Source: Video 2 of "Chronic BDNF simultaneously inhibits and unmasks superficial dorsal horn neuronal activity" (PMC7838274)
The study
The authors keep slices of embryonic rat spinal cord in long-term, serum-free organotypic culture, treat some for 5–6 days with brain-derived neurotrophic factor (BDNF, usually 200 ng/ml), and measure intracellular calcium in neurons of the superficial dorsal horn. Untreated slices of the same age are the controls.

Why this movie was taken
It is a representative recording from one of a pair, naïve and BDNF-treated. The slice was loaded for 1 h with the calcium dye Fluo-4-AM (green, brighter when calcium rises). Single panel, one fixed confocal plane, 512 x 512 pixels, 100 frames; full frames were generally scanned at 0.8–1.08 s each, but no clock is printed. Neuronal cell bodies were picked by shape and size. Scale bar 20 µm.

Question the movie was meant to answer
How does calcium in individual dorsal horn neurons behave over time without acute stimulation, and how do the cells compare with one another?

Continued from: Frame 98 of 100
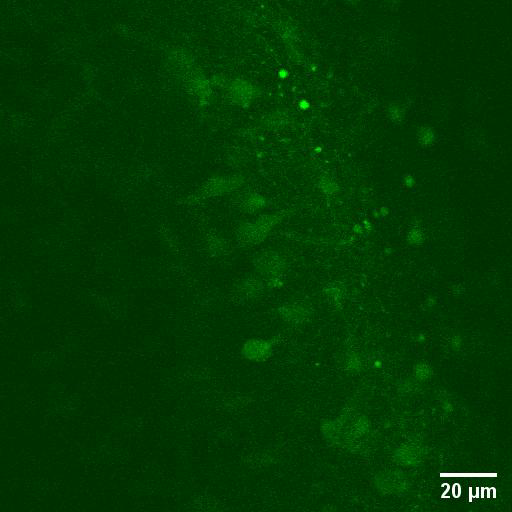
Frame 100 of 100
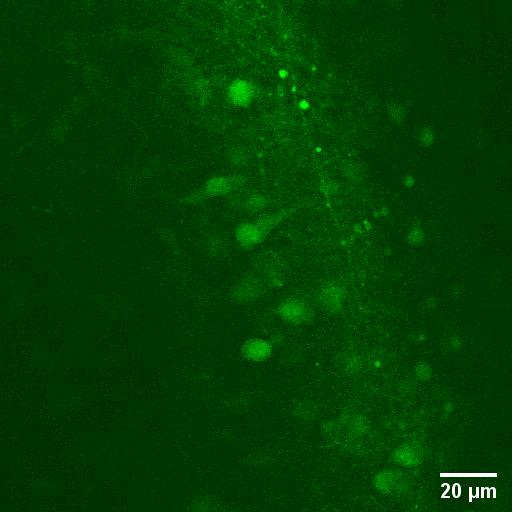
The dorsal horn network ends its long silence with a thirteenth shared burst, about 17 frames (roughly 14–18 s) after the twelfth, and it is the strongest of the recording. Its return at full breadth and greater size argues against lasting rundown or light damage; a failed trigger or temporary dip in excitability fits better.

At frame 99 the tapering neuron, the oval somata, the lower pair and the neuropil around them rise, with calcium extending far along the tapering neuron's dendrite. The upper round soma and upper neuropil follow at frame 100, as expected from a mid-scan onset. The spindle-shaped cell above the tapering neuron, usually a weak participant, now shows its largest rise. By frame 100 the dendrite, lower neuropil and adjacent cluster soma have largely cleared, while the tapering and oval somata stay raised.

Across the recording, longer rests precede larger rises in most responsive somata, so the network seems to recover a resource during silence, probably releasable transmitter or excitability. Cultured cortical networks behave similarly: the preceding interval best predicts burst length [PMC3240185]. These neurons share burst timing but differ in clearance and resting signal. That suggests network-driven firing with cell-specific calcium handling; this clip alone cannot attribute either to BDNF.

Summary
Superficial dorsal horn neurons are wired together, and shared excitation probably makes many of them fire at once. Calcium then enters their somata and processes, and pumps, exchangers and stores remove it. Fluo-4 reports this indirectly. Over 100 frames (about 80–108 s), the network produced thirteen shared calcium rises without acute stimulation, beginning near frames 5, 11, 16, 23, 32, 41, 46, 54, 62, 68, 77, 82 and 99, and the opening decay suggests another just before recording. The first twelve came five to ten frames apart (about 4–10.5 s, mean seven frames). The network then stayed silent for about 17 frames (14–18 s) before its strongest burst.

Neuropil and thin dendrites usually cleared calcium within a frame or two, and most somata within three to five. Calcium often reached baseline well before the next burst, so clearance alone probably did not set the pauses. Longer rests preceded larger rises, which points to gradual recovery of synapses or excitability, followed by chance reignition. In other embryonic spinal cultures, blocking AMPA receptors stops such bursts and persistent sodium current helps drive them [PMC7198714]; neither was tested here. Scan timing explains most apparent lags between cells.

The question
The movie answers this partly. Responsive neurons, including the upper round soma, tapering neuron, oval somata and lower pair, raise calcium repeatedly, irregularly and nearly together. Frames 5, 11, 32, 62 and 99–100 show shared rises; frames 52, 74 and 89–98 show quiet, when no cell clearly rises alone. Cells differ in clearance speed, peak and resting signal: the lower oval soma keeps a high resting signal, the spindle-shaped cell joins weakly, and the dim cell beside the upper round soma and the small outer bodies barely change. At roughly one frame per second, spike number and firing order remain unresolved.

The companion clip of the same study differs. Its shared neuropil rises are smaller and its cells less correlated, and a few cells raise calcium for many frames largely on their own. If that clip is the naïve slice, the pair fits stronger synchrony after BDNF, but the labels are unconfirmed and two slices cannot establish an effect. Bursting alone does not require added BDNF: untreated embryonic spinal cultures burst too [PMC7198714].

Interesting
First, burst size tracks the rest before it. Allowing for scan timing, most responsive somata rose more after long gaps (frames 41–42, 99–100) and less after short ones (frames 46–47, 82–83), with a correlation of about 0.85 over the eleven ordinary gaps. Size did not clearly predict the following gap. In cortical cultures the preceding interval likewise predicts burst length, attributed to synaptic depression and recovery [PMC3240185]. Confidence in the pattern is fairly high, in the cause moderate. Faster, longer imaging with paired recordings, and stimulation at set delays after a burst, would test it.

Second, neighbouring processes differ in participation. The long beaded process lights up with bursts and fades at rest, and a thin process near the lower cluster appears for one frame at several onsets (frames 46, 54, 77, 82). The process toward the row of beads keeps nearly constant signal and is merely masked by active neuropil. The first two are probably axons or dendrites of the bursting network. Filling single cells, or labelling axons and glia, would show whose they are.

Third, the lower soma of the lower pair repeatedly cleared calcium before its partner (frames 46–47, 57–59, 83), with decay roughly twice as fast. Stable differences in pumps, buffers or firing are moderately likely. Patch recording with evoked, matched spike trains, then staining for transmitter type and calcium-binding proteins, could separate these.

